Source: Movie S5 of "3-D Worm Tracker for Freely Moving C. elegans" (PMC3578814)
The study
The authors build a tracker with two synchronised cameras at right angles and use it to follow the position and body posture of single C. elegans moving freely in a block of 2.5% gelatin in a small cuvette.

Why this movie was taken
It is one of two example worms shown as 3-D reconstructions of body posture. The animal is a wild-type (N2) young adult hermaphrodite. This is not a direct camera image: the worm's midline was extracted from the two transmitted-light views, combined into a 3-D skeleton, and given a volume using body widths measured in a separate 2-D recording. The gold surface and blue background are display colours and report no marker; small surface bumps may come from the rendering. One view is shown, with no printed axes, clock, scale bar or head label. Such recordings were made at 13 frames per second, but the playback speed is not stated, nor is whether the viewpoint stays fixed. Body thickness is about 70-90 µm.

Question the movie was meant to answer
What postures does the worm's body take in 3-D, and how does its direction of movement behave over time?

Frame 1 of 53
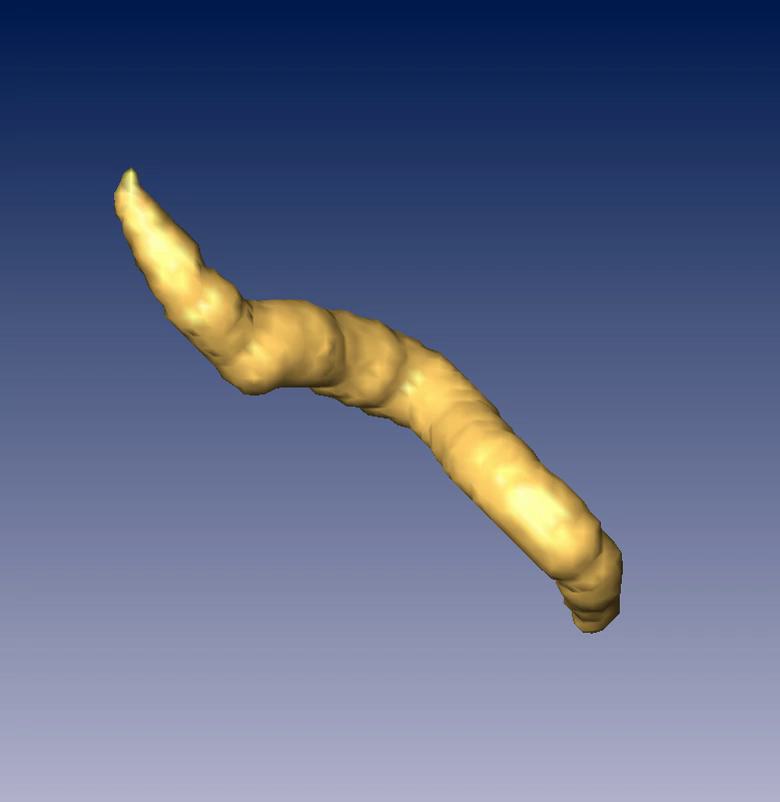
The system is one young adult hermaphrodite crawling through gelatin, a medium that surrounds it and gives its body something to push against on every side. Known from other work, 95 body-wall muscle cells in four longitudinal quadrants bend a pressurised, cuticle-bound body. Cholinergic motor neurons excite muscle on one side while GABAergic neurons relax the opposite side, and proprioceptive coupling passes each bend along the body. B-type motor neurons drive forward waves and A-type backward ones, with command interneurons such as AVB and AVA selecting between them. On agar the worm lies on its side and bends dorsoventrally. Here the question is whether its posture leaves a single plane, and how often its direction of travel switches.

At this moment the worm holds a shallow, uneven wave: a sharper bend behind the tapered end, an opposite, gentler bend at mid-body, and a turn near the blunt end. That blunt end looks short and partly hidden behind the body, so it probably points away in depth, suggesting a non-planar posture, though one view cannot prove it. The finely tapered end is probably the tail, but foreshortening makes this tentative. A single posture cannot reveal whether the worm is moving forward, reversing or pausing.

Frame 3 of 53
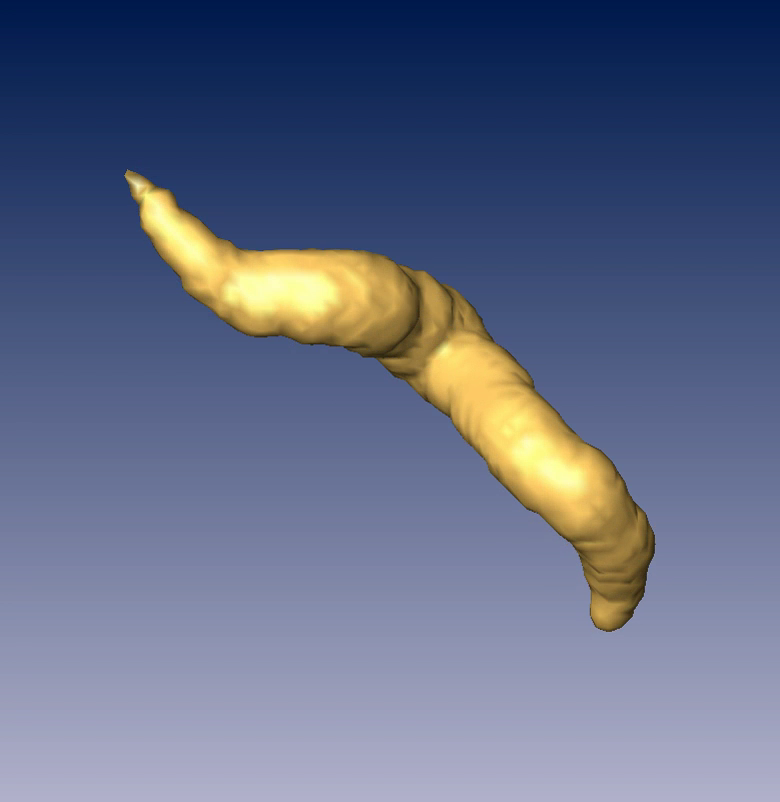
The worm's bending wave appears to be travelling toward the tapered end. The sharp bend behind that end shifts closer to its tip across two successive steps, by almost a tenth of the visible body length, and the broader mid-body bend moves the same way. If the tapered end is the tail, this head-to-tail propagation would fit forward crawling, probably driven by B-type motor neurons and relayed by proprioceptive coupling. Only two steps are available, however, so the direction of travel remains provisional.

Body-wall muscle is also reshaping the posture in depth. Midway along, one stretch now ends in a rounded shoulder that hides part of its neighbour, while more of the blunt end has come into view. The visible body is only about eight body widths long, too short for an extended worm seen side-on, so much of the trunk must slope along the line of sight. That is compatible with a truly non-planar posture, but a flat wave seen obliquely, or the worm rolling about its long axis, could look similar.

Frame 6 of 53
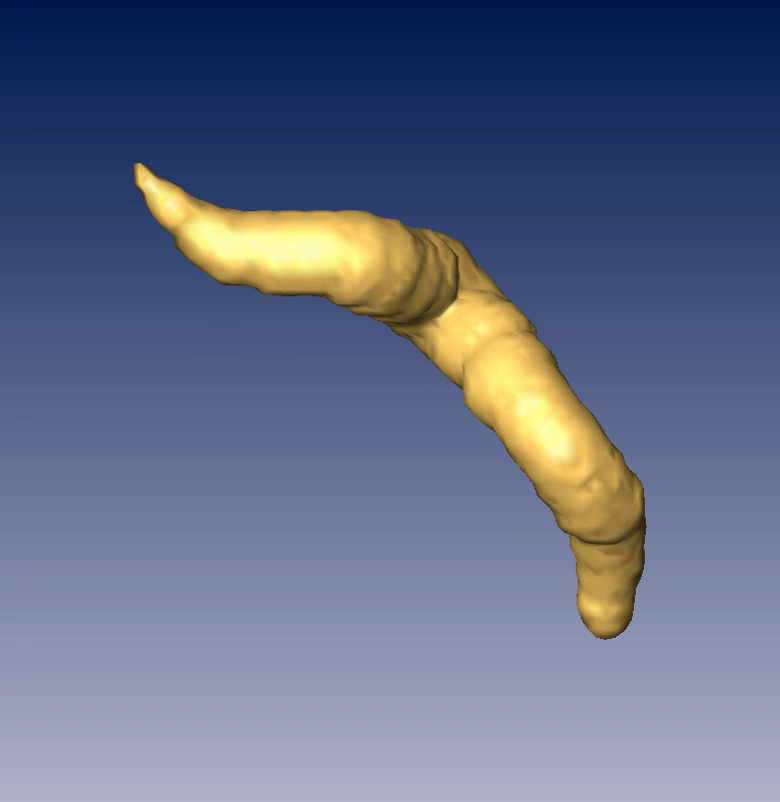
The worm is continuing the same bending wave without switching direction. The bend behind the tapered end moves still closer to the tip, shortening the narrow stretch beyond it, while the once fairly straight stretch between mid-body and blunt end curves. The mid-body and blunt-end turns bend the same way in this view and now blend into one longer arc. If the taper is the tail, this still fits a head-to-tail wave, with muscle on the inside of the arc probably contracting as the opposing muscle relaxes.

The trunk seems to shift sideways between two nearly fixed tips, but each image is re-centred on the worm's outline, so only changes of shape are informative here and forward progress cannot be shown.

Depth curvature persists. The mid-body overlap keeps nearly the same place along the body, edging toward the taper like the bends, and a second overlap forms beyond it toward the blunt end. This could be out-of-plane bending or body roll.

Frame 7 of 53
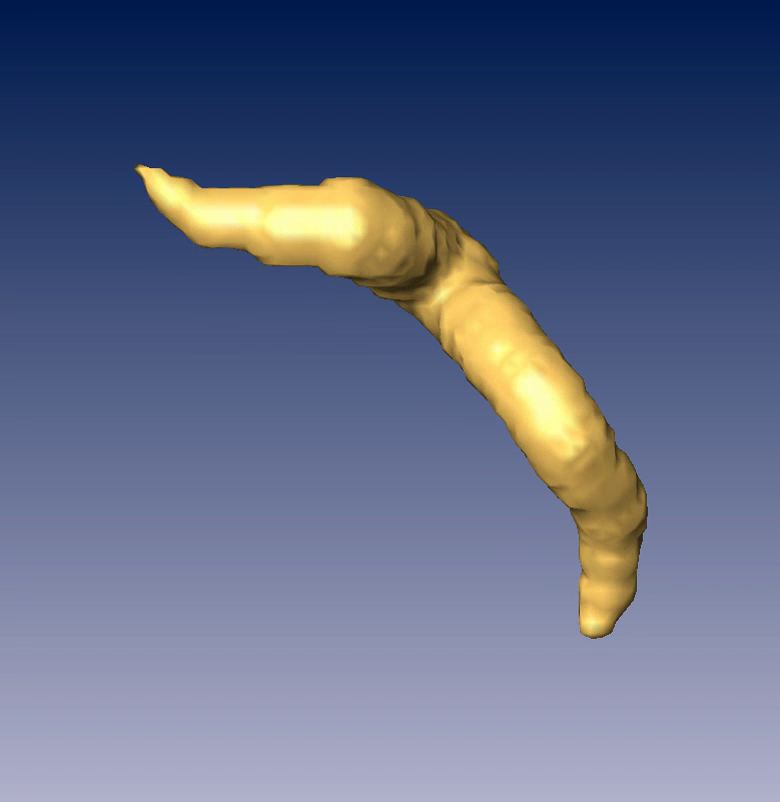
The worm continues the same wave, with no sign of a switch in direction. The bend behind the tapered end again lies nearer the tip, the mid-body crease shifts the same way along the body, and the bend near the blunt end leaves slightly more body beyond it. If the taper is the tail, this still fits a head-to-tail wave of muscle contraction, relayed from each segment to the next. It is only a small step and, because the view is centred on the worm, it cannot establish forward travel.

The body's depth profile is relaxing in places. The sharp mid-body overlap softens into a crease, and the overlap near the blunt end gives way to a nearly continuous surface, exposing more of that end. Those segments probably point less steeply along the line of sight, through a passing out-of-plane bend, body roll or both.

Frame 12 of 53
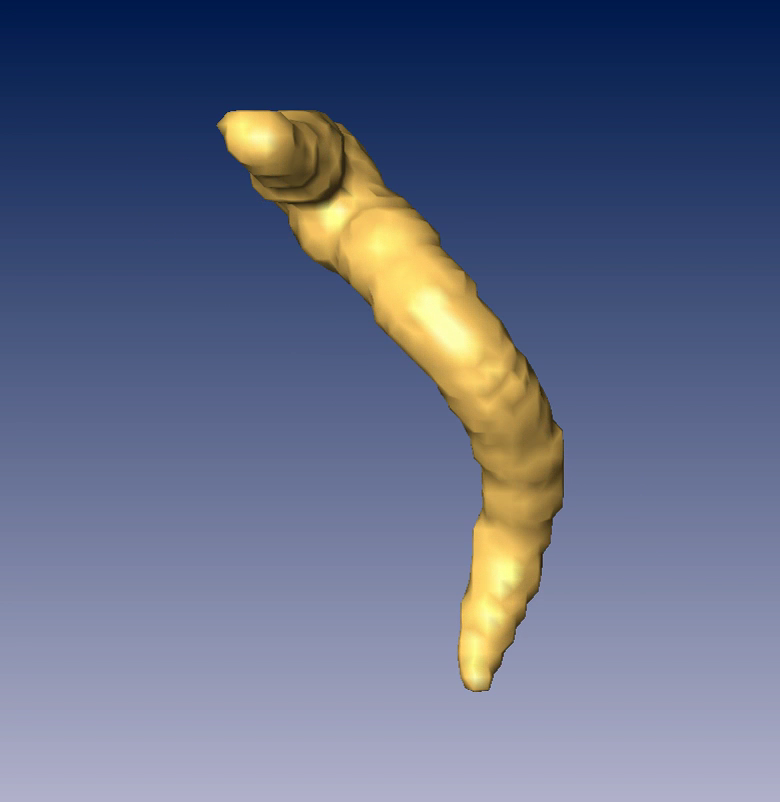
The worm's bending wave runs off the formerly tapered end while the bend behind the opposite tip moves along the body. The first bend reaches the very end and flattens out, and the opposite bend moves steadily away from its own tip, leaving a longer stretch of body beyond it. This fits a wave travelling toward the former taper, with no switch, although some of the lengthening may be uncovered depth.

Most of this is gradual, but in the last step the formerly tapered half shortens abruptly into a stub that hides its neighbour, so it now probably points toward the viewer. In the same step the far bend advances about four times its usual distance yet keeps its curvature. That argues against a changed viewpoint and suggests that a few postures were skipped, so the swing out of plane was probably slower than it looks. A reconstruction error at this end is also possible.

The end I called blunt now looks slender, and the other loses its fine point as it foreshortens, so tip shape is a weak guide to head and tail here.

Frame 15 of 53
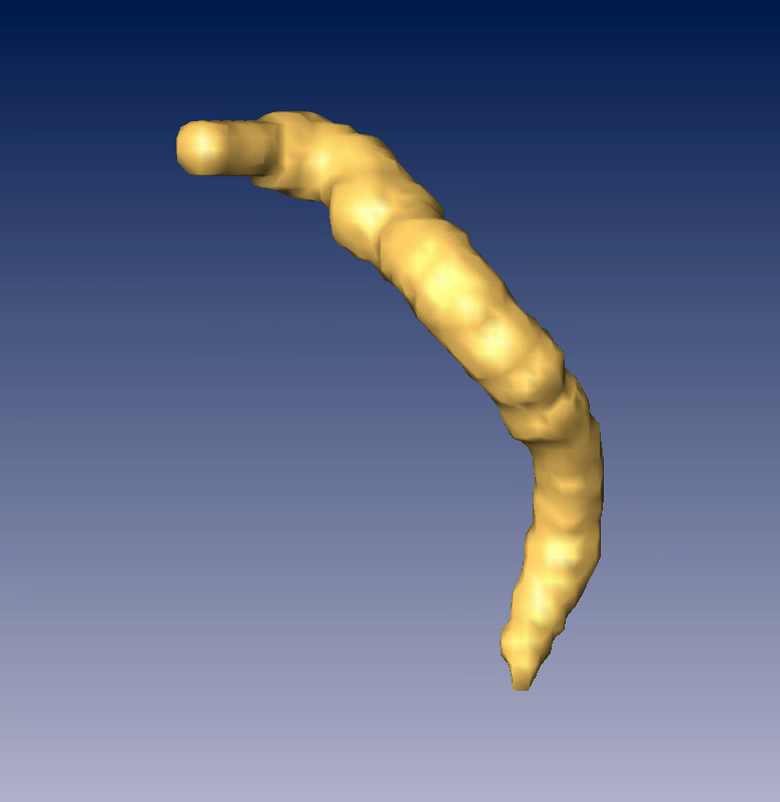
The worm is holding one end out in depth and then swinging it partly back across the view, so its posture is probably truly three-dimensional. The stub first turns almost end-on, its rounded tip covering the stretch behind it, then extends outward as a short, straight segment. The rest of the body stays clearly curved while this end points at the viewer. A flat worm with its end aimed along the line of sight would lie edge-on and look straight, so a single flat bending plane does not fit, unless the stub is misreconstructed. The far half keeps nearly the same curve, which favours local bending over whole-body roll.

The swinging end looks blunter than the opposite tip, but a tapered tail seen nearly end-on would also look rounded, so this does not make it the head. The earlier wave toward it still fits a tail. The body now forms one open C, and its main bend does not clearly travel over these few postures, so they add nothing about direction.

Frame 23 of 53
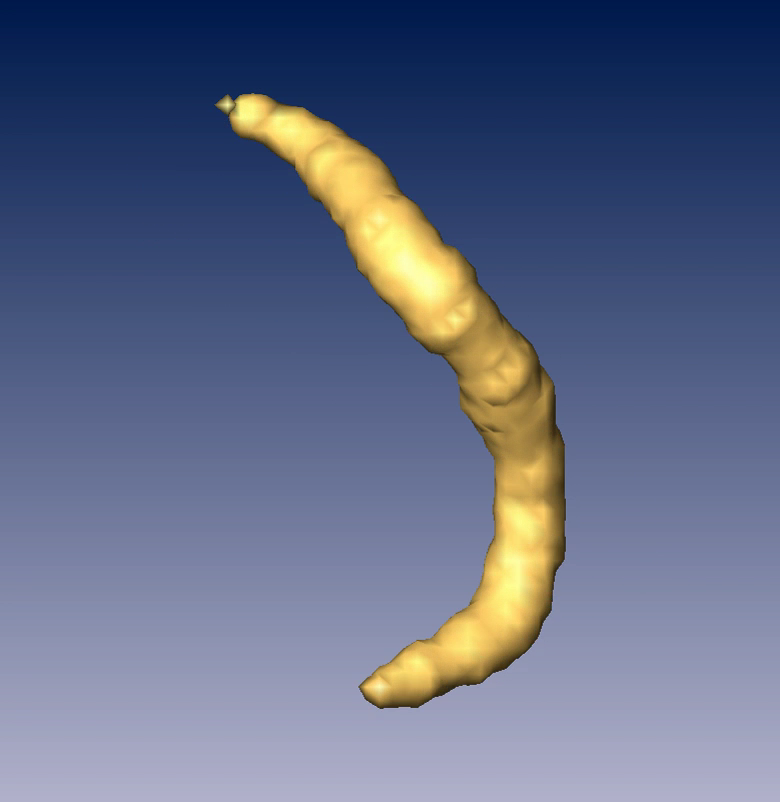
The worm is building a new bend from the end opposite its foreshortened one, and this is the clearest sign of wave direction for several frames. That end first hooks inward over a short stretch, then a longer length of body comes to lie beyond the bend, while the turn near the opposite end flattens. The shaded stretch that marks a slope in depth also moves along the body, by about a tenth of its visible length. All of this fits a wave still travelling toward the original taper, with no switch in direction.

The original taper stays nearly end-on for most of the interval, at times showing a small knob within a wider ring, as expected of a tapered end viewed along its axis. Meanwhile the trunk remains curved across the view, which further favours a non-planar posture. The taper then abruptly extends as a slender end in line with the trunk, through muscle bending in depth, skipped postures or a reconstruction error.

Forward crawling, with the new bend starting at the head and the slender end as tail, is the more plausible reading.

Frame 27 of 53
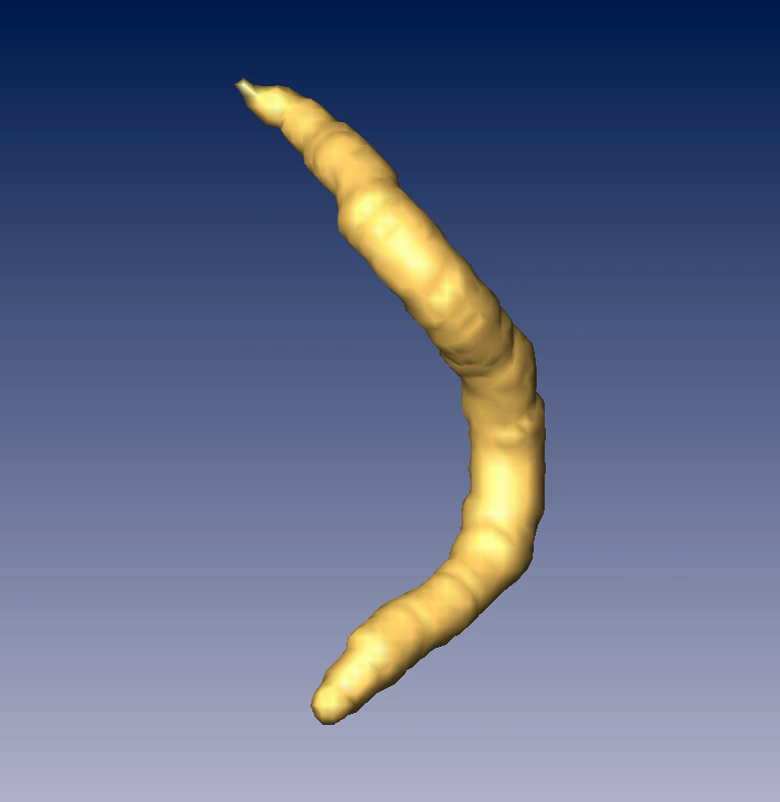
The worm is passing its new bend along the body toward the original taper, continuing the wave without a switch in direction. The bend moves steadily away from the end that had hooked, leaving a longer, straighter stretch beyond it, and the mid-body turn shifts slightly the same way. The hooking tip then swings outward, starting a slight bend of the opposite sense. This may be contraction switching to the opposing muscles near that end, or a swing of the end alone.

The direction of the wave, together with the rounded tip opposite a fine point, strengthens the case that this is the head and the worm is crawling forward. Net travel cannot be shown in a view centred on the worm.

The shaded mid-body stretch travels too, about a tenth of the visible body length toward the fine tip, so the slope in depth is moving along the body with the bends. The fine tip's changing point is not reliable evidence of muscle bending, because reconstruction errors are likely at so thin an end.

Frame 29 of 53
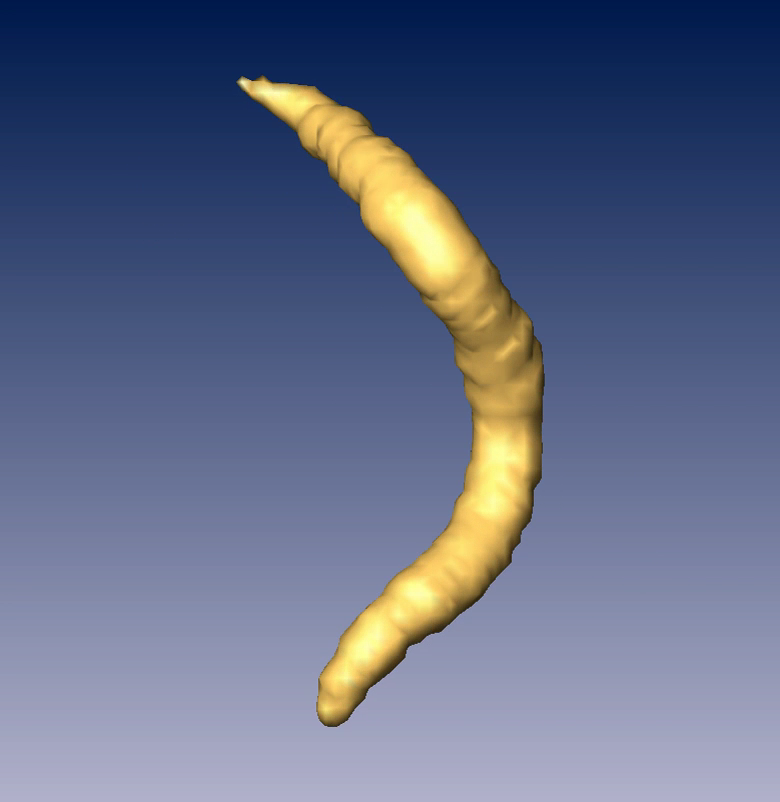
The worm's wave hardly advances over these two steps, and nothing suggests a switch in direction. The main bend, sharpest in the half nearer the rounded end at first, spreads into a smoother arc as the nearly straight stretch leading to the fine tip bows outward, but the bends keep nearly the same places along the body.

Behind the rounded end, the slight opposite bend of the last note deepens in the first step and holds in the second, so it is probably real rather than flicker. It stays close to the tip and has not yet moved along the body. Muscle contraction may have switched to the opposing side at the start of a new half-wave, or the head alone may be swinging if this is the head. Known from other work, the head can bend in all directions whereas the rest of the body bends only dorsoventrally (PMC4424945).

The mid-body crease softens but its shaded stretch persists in place, suggesting that the trunk still slopes in depth, with a less abrupt transition. Changes at the fine tip remain too erratic to attribute to muscle.

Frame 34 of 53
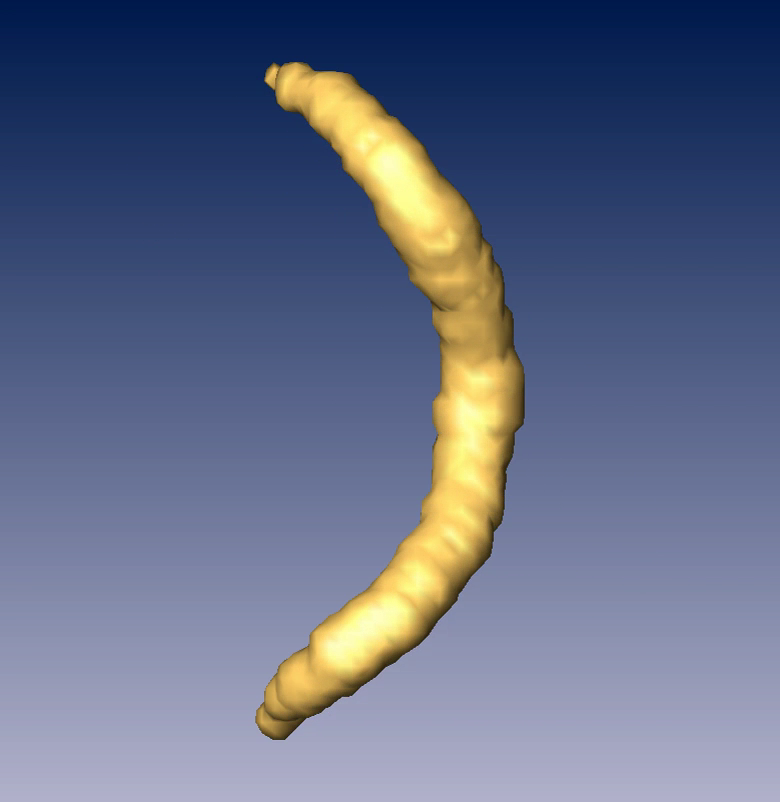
The worm's small opposite bend behind its rounded end fades and then returns in the same place, while that end turns away in depth. The end straightens nearly into line with the trunk by the middle of the interval and later swings outward again. Its tip repeatedly sits behind a rounded shoulder, so muscle there has probably shifted the bend partly out of the plane of view. Because the small bend comes and goes without travelling along the body, it fits an exploratory head swing better than the start of a new half-wave, if this is the head; body roll is also possible.

The main bend flattens into a smoother C. The shaded mid-body stretch and the bend beside it both lie slightly nearer the opposite tip, which fits slow continued propagation that way. No switch is visible. The opposite tip alternates between stub and point, with a detached fragment at times, a reconstruction fault that makes its fine shape unreliable, although that end stays narrower than the rounded one.

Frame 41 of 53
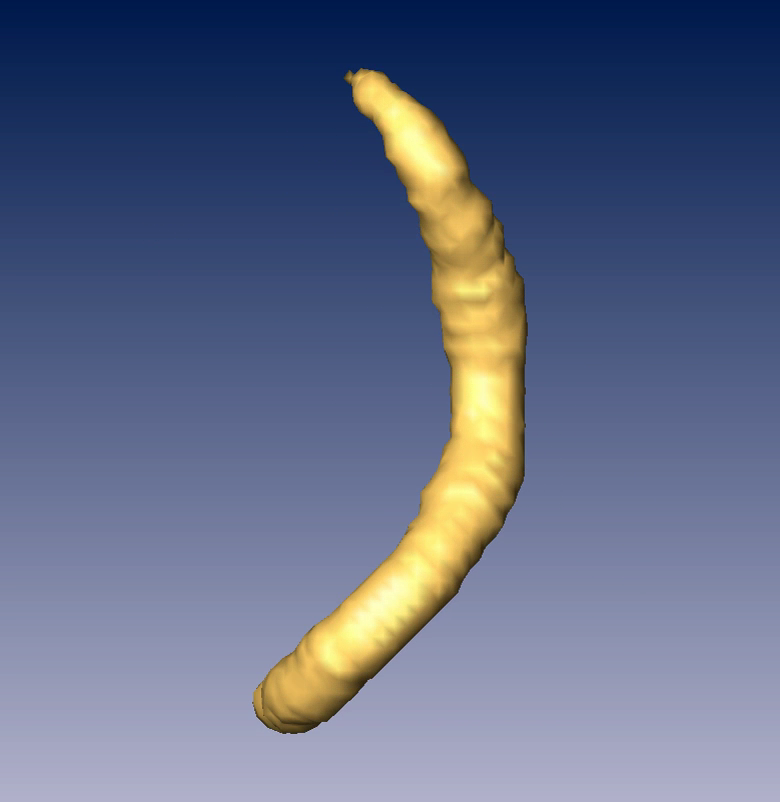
The worm is still passing its bends toward the fine tip. The depth-sloped, shaded stretch advances about a tenth of the visible body length that way. The bend in the half nearer the rounded end also creeps toward mid-body, where it becomes the main bend as the arc beyond it weakens. Muscle tone on the inside of the old arc has probably fallen along the fine-tip half, so the smooth C gives way to a straighter trunk on either side of one bend. That uncurling is what a passing wave leaves behind as the older curve moves off toward the tail, so it gives no reason to suspect a pause or reversal.

The rounded end first kinks farther outward, then its narrow tip tucks back to leave a blunt, foreshortened end. If this is the head, that brief swing and return fits exploration by head muscles, independent of the body wave, although a reconstruction error at the tip remains possible. Net travel cannot be read from a view centred on the worm.

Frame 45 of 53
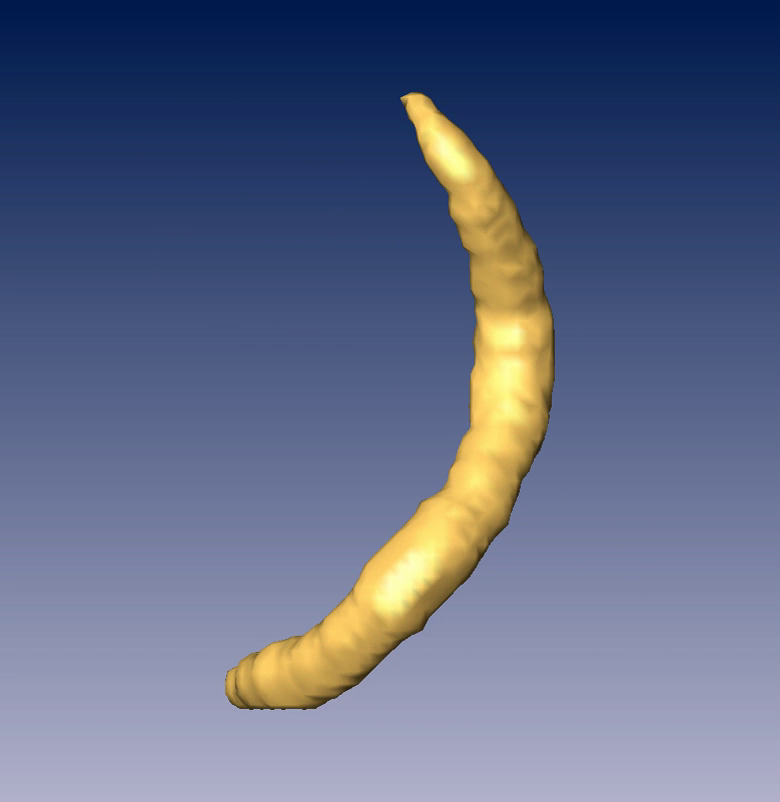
The worm is starting another bend at its rounded end while the older bend moves toward the fine tip, so the wave continues in its original direction. The rounded end emerges from its foreshortened position and hooks sharply toward the inside of the C by frame 43, and then a longer stretch curves more smoothly. Meanwhile the main bend crosses mid-body and rounds out as the straight trunk beside it bows, probably as inner-side muscle contraction passes to neighbouring segments. The hook appears in one large step, so a posture or two may have been skipped.

Both bends turn the same way in this view, however, whereas a flat undulation normally alternates. The hook may therefore be a head swing, or an opposite half-bend between them may lie in depth. The shaded stretch moves a little closer to the fine tip, so the slope in depth is travelling with the bends.

The rounded end's underside looks cut flat, probably by reconstruction, so only its direction is informative. Forward crawling remains the best reading.

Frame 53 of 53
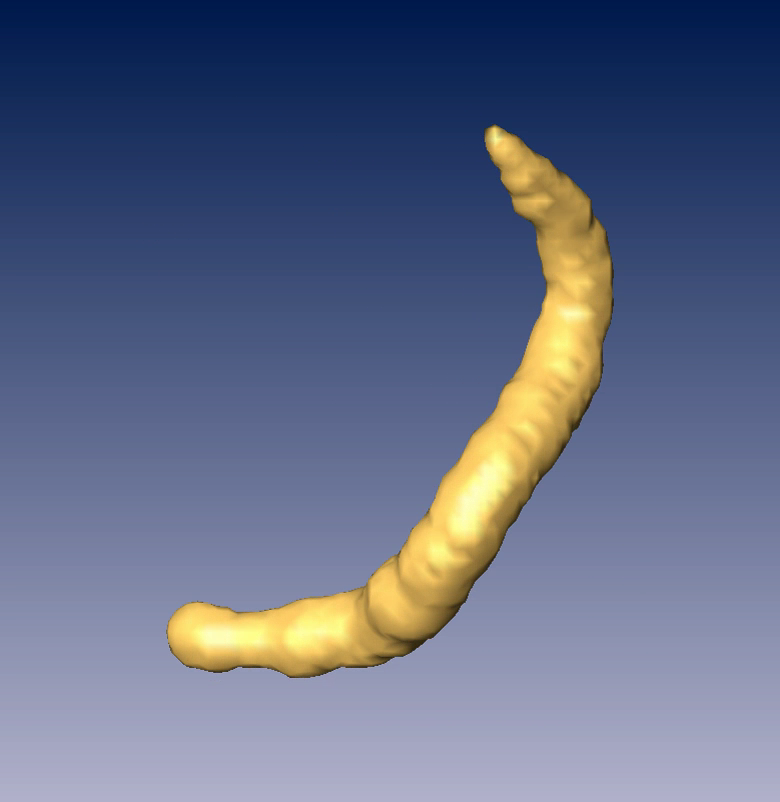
The worm is passing both bends toward the fine tip, the clearest propagation in the movie. The older bend moves from mid-body into the last quarter, while the newer one leaves the rounded end, with more body beyond it and a straighter trunk between. The shaded stretch also shifts slightly toward the fine tip, so the depth slope probably travels with the wave. This strongly favours a forward wave from a head at the rounded end, probably driven by B-type motor neurons and proprioceptive coupling.

Both bends still turn the same way. A flat undulation would show an opposite bend between them from any oblique angle, so the alternating half-wave probably lies in depth, giving a non-planar posture. The knob-like rounded tip appears only at the end and may reflect foreshortening or reconstruction.

In gelatin, slip should be small, yet the bends slide across the view while the body stays centred. Each image is re-centred on the worm's outline, which is why net travel never shows. No direction switch is established in this movie.

